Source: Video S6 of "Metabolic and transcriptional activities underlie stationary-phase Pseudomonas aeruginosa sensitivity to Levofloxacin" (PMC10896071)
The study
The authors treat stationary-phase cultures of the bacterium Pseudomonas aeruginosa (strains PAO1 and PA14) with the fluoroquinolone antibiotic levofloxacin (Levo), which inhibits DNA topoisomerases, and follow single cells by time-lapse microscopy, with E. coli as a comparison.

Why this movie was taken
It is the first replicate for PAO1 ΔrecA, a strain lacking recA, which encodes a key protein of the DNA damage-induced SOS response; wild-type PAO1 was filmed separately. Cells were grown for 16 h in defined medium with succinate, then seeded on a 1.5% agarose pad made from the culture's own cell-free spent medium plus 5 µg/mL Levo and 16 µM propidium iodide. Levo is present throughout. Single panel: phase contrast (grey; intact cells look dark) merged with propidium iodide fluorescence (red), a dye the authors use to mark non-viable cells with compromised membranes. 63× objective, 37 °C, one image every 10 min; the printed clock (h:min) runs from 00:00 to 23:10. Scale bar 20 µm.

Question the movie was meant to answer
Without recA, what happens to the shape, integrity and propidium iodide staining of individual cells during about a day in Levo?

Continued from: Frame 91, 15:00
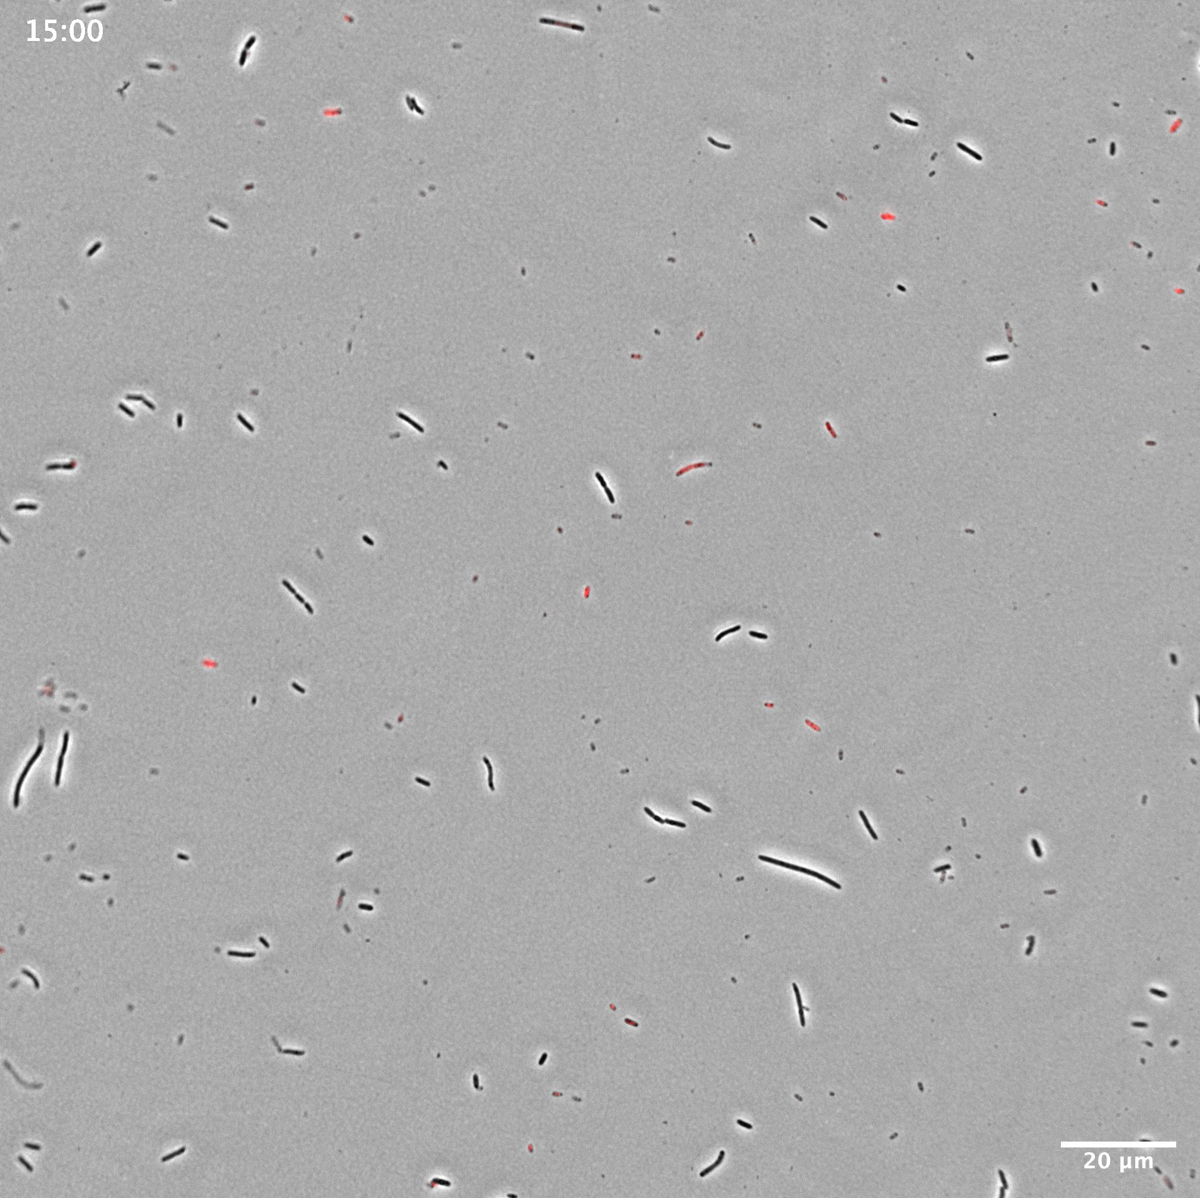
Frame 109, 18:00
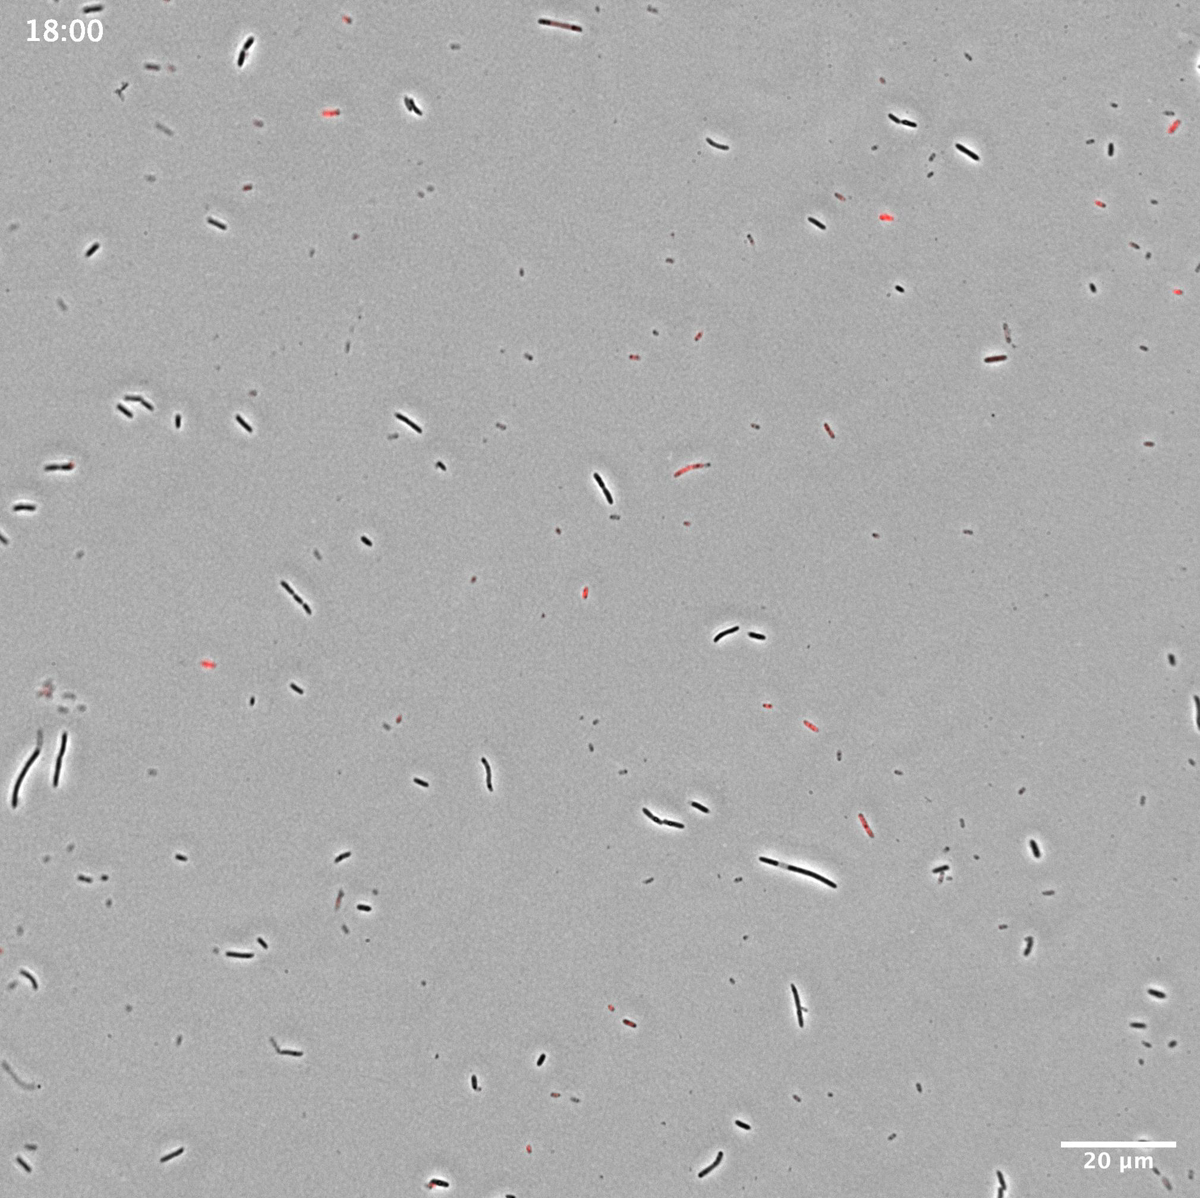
Growth has ceased in almost every cell, and survivors now mainly differ in when they fail. The larger late starter stops elongating near 15.5 µm just after 15:00; a pale gap appears about 15:20, a third of the way from one pole, and widens to about 1 µm by 15:40. Total length falls by about 1 µm as this happens, both dark segments still exclude propidium iodide, and the gap keeps widening slowly. Cytoplasm has probably lost water and drawn back inside a continuous wall as turgor falls; the gap alone does not show completed division.

The rod that re-expanded at 14:30 stains between 16:30 and 17:00 and shortens from about 5.6 to 4.9 µm, fitting turgor loss as its membrane fails. Dye thus follows re-expansion by about two hours. Another dark rod acquires faint dye by 18:00, and a short one pales without evident staining. In one elongated cell, weak staining strengthens along the middle but not at the ends. Its middle is the zone that was a pale gap before cytoplasm spread into it around 11:00, so the dye probably marks leaked or diluted nucleic acid there rather than a nucleoid held centrally. Most other dark cells are unchanged, so death remains asynchronous even under constant drug.

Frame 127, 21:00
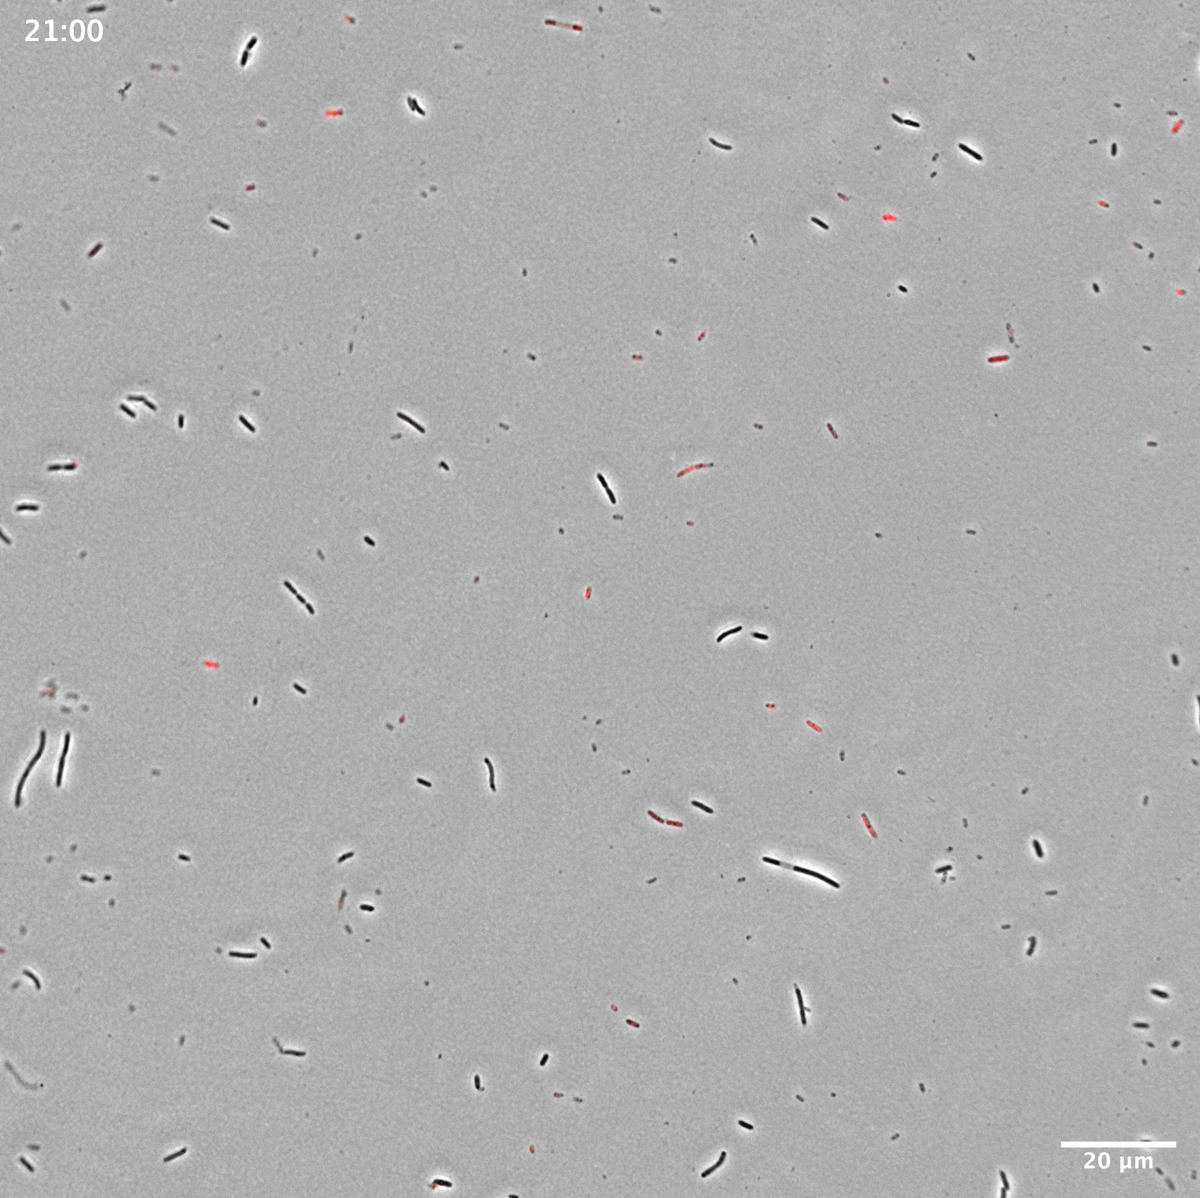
Barrier failure continues with no growth, and permeabilization can be gradual as well as abrupt. The dark rod that was faintly stained at 18:00 brightens over the next three hours, mostly after 20:00, while keeping its outline, suggesting a small or slowly worsening membrane leak; unfolding of a compact nucleoid could also expose more binding sites. An end-to-end pair, dark until about 19:30, fails one member at a time: the first stains at 20:00 and its partner at 20:40. The delay suggests that their cytoplasms were already separate, although damage in one may have hastened failure in the other.

The 15 µm filament's pale pole, which had slowly lengthened, fills within one ten-minute step, between 19:30 and 19:40, without dye entry. The rest of the cell becomes about 15% less dense at the same moment, so the same cytoplasm has spread through a shared envelope; that pole was not a sealed, dead compartment. As in the cells that re-expanded earlier and later stained, this probably marks early inner-membrane failure rather than recovery. The late starter, by contrast, keeps its pale gap and excludes the dye. The elongated cell with central staining shortens after 20:00 and loses density in its middle, fitting leakage of contents. Many dark rods remain unchanged, but dye exclusion does not prove they could regrow.

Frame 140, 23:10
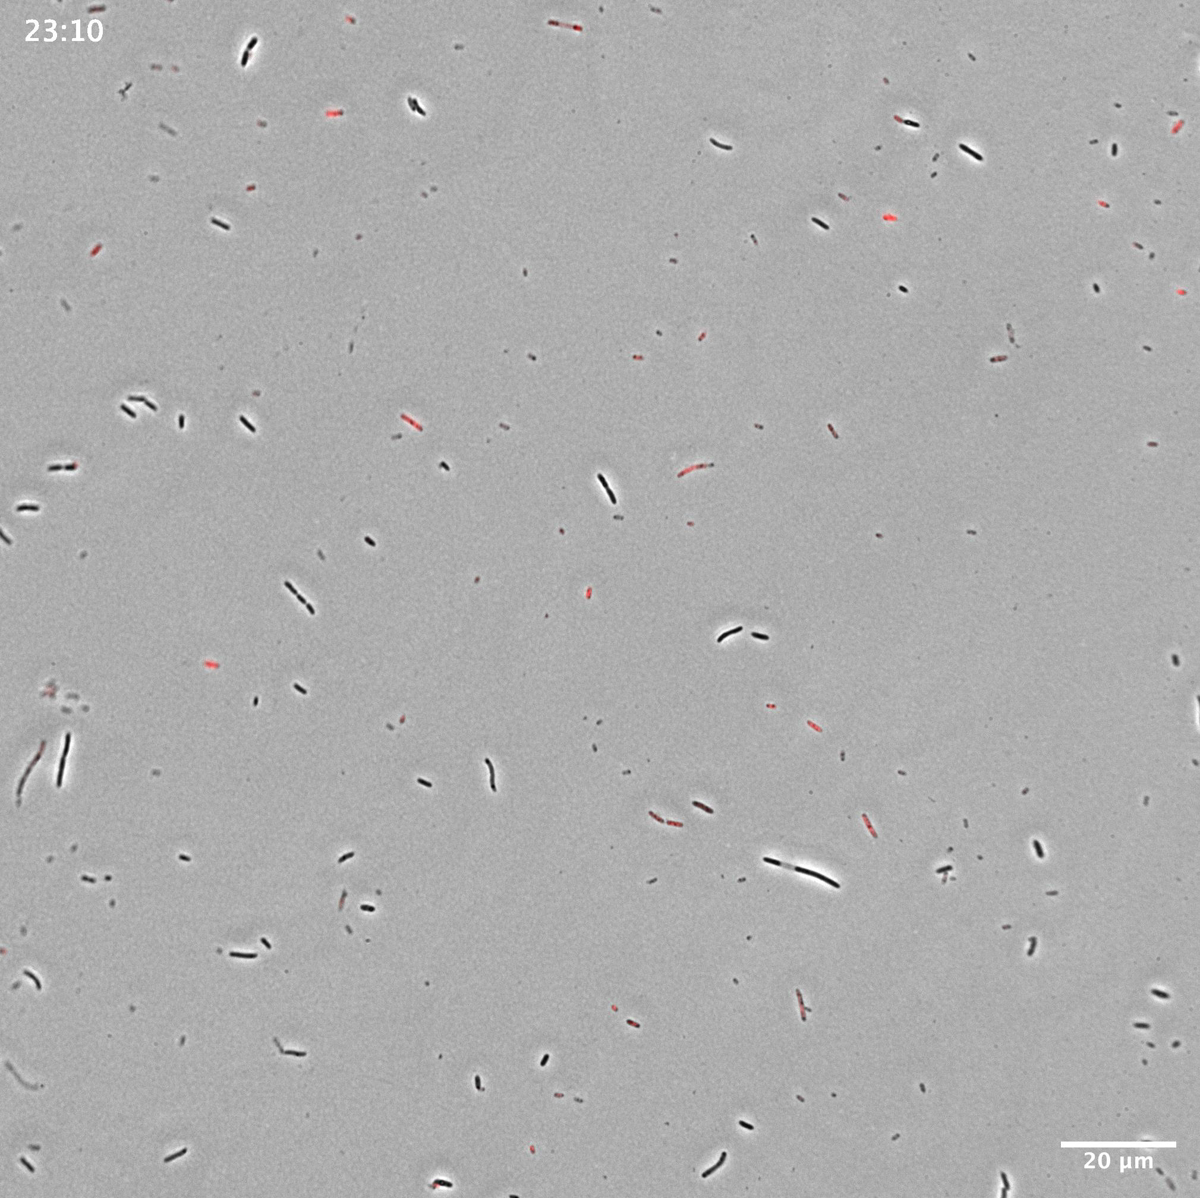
Barrier failure speeds up again over these last two hours, to about the rate of the first six, and reaches the longest filament. It pales along its whole length between 21:00 and 21:10, about an hour and a half after its pole refilled, then shortens by roughly 15% and retains faint, patchy propidium iodide. It has probably lost turgor and most of its cytoplasm while its wall held, as the final step of a failure that began with re-expansion. The gradually staining rod abruptly loses density and much of its dye between 21:20 and 21:40, fitting a small leak that ended in a larger breach.

One member of an end-to-end pair stains at 21:10 beside a partner that stays dark, so their cytoplasms were probably separate. Between 21:50 and 22:30, several previously dark rods become clearly stained, including a 5–6 µm rod and a longer one that ends visibly segmented.

The late starter keeps its gap and, like just over half of the rods that began dark, still excludes dye. Without RecA, then, some cells filament, but death is staggered across lengths and usually leaves a cell-shaped remnant; I see no clear explosive lysis at ten-minute sampling.

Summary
Levofloxacin traps gyrase and topoisomerase IV on cut DNA. Without RecA, cells cannot carry out recombinational repair or switch on RecA-dependent SOS. The population began as short rods, already mixed with pale or propidium iodide-stained cells. By 03:00 most intact rods had lengthened, typically from 2 to 3 µm, despite drug and spent medium, probably on residual nutrients. After that most stopped, some formed kinked, pinched or gapped cells, and one filament reached 15 µm by 06:00. Growth then narrowed to a few cells; the main late starter went from about 3 µm at 06:00 to 13–14 µm at 12:00 and 15.5 µm at 15:00. Damaged, unsegregated chromosomes probably hindered division, though neither DNA nor septa were visible directly.

Cells lost membrane integrity one by one throughout. Of 86 rods that I could follow from a dark, unstained start, about 15 were lost before 06:00, fewer per hour through the middle of the movie, and about 5 after 21:00; 48 were still dark and dye-excluding at the end. Some stained suddenly, one over several hours, and others paled with little dye. The 15 µm filament collapsed at 21:00–21:10.

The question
Without RecA, most intact cells stay short or elongate modestly, while a few become filaments (06:00, 12:00). Integrity then fails asynchronously in short and long cells. Dead-looking cells usually remain as stained or pale, cell-shaped remnants (18:00, 23:10), and I saw no clear explosive lysis. Filamentation here therefore does not require RecA-dependent SOS.

The study's wild-type PAO1 film helps with the wider question. It also shows filaments, but many of its cells turn abruptly into faint, unstained ghosts, mostly between 03:00 and 09:00: of 168 cells dark at 03:00, about 76 paled without dye and 44 stained, against about 2 and 23 of 61 here. This fits other work in which explosive lysis was not seen in a *recA* mutant (PMC4834629). The count is rough, from one film each with different cell density and preparation, and there is no drug-free control, so how much death Levo causes is not shown. Ten-minute sampling could miss brief events, and dye exclusion does not establish viability.

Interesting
First, the late starter accelerated after 07:00, hours after most cells had slowed. It may have left dormancy late or carried less damage. The delay is clear, its cause a guess. A growth-rate reporter with labelled DNA, with and without Levo, could separate these.

Second, pale regions can reverse, and reversal looks ominous. The filament's pole paled at 06:30–06:50 and refilled at 19:30–19:40 as the body became less dense; it collapsed at 21:10. Three other cells re-expanded abruptly (11:00, 13:00, 14:30) and stained roughly one to two and a half hours later. The late starter's gap, opened around 15:20, never closed, and it never stained. Cytoplasm probably retracts inside the wall, as in plasmolysis, and springs back when the inner membrane starts to leak small solutes. I am confident of the order, less of the mechanism. Membrane and periplasmic markers, plus cytoplasmic GFP, would test it.

Third, the curved filament paled around 13:00–13:50 without evident dye, and some stained cells later faded. Propidium iodide probably undercounts dead cells because nucleic acid is degraded or leaks out, though bleaching could explain fading. I am fairly confident of the undercount. Faster imaging with labelled DNA and cytoplasmic GFP, compared with reduced-exposure fields, would test it.

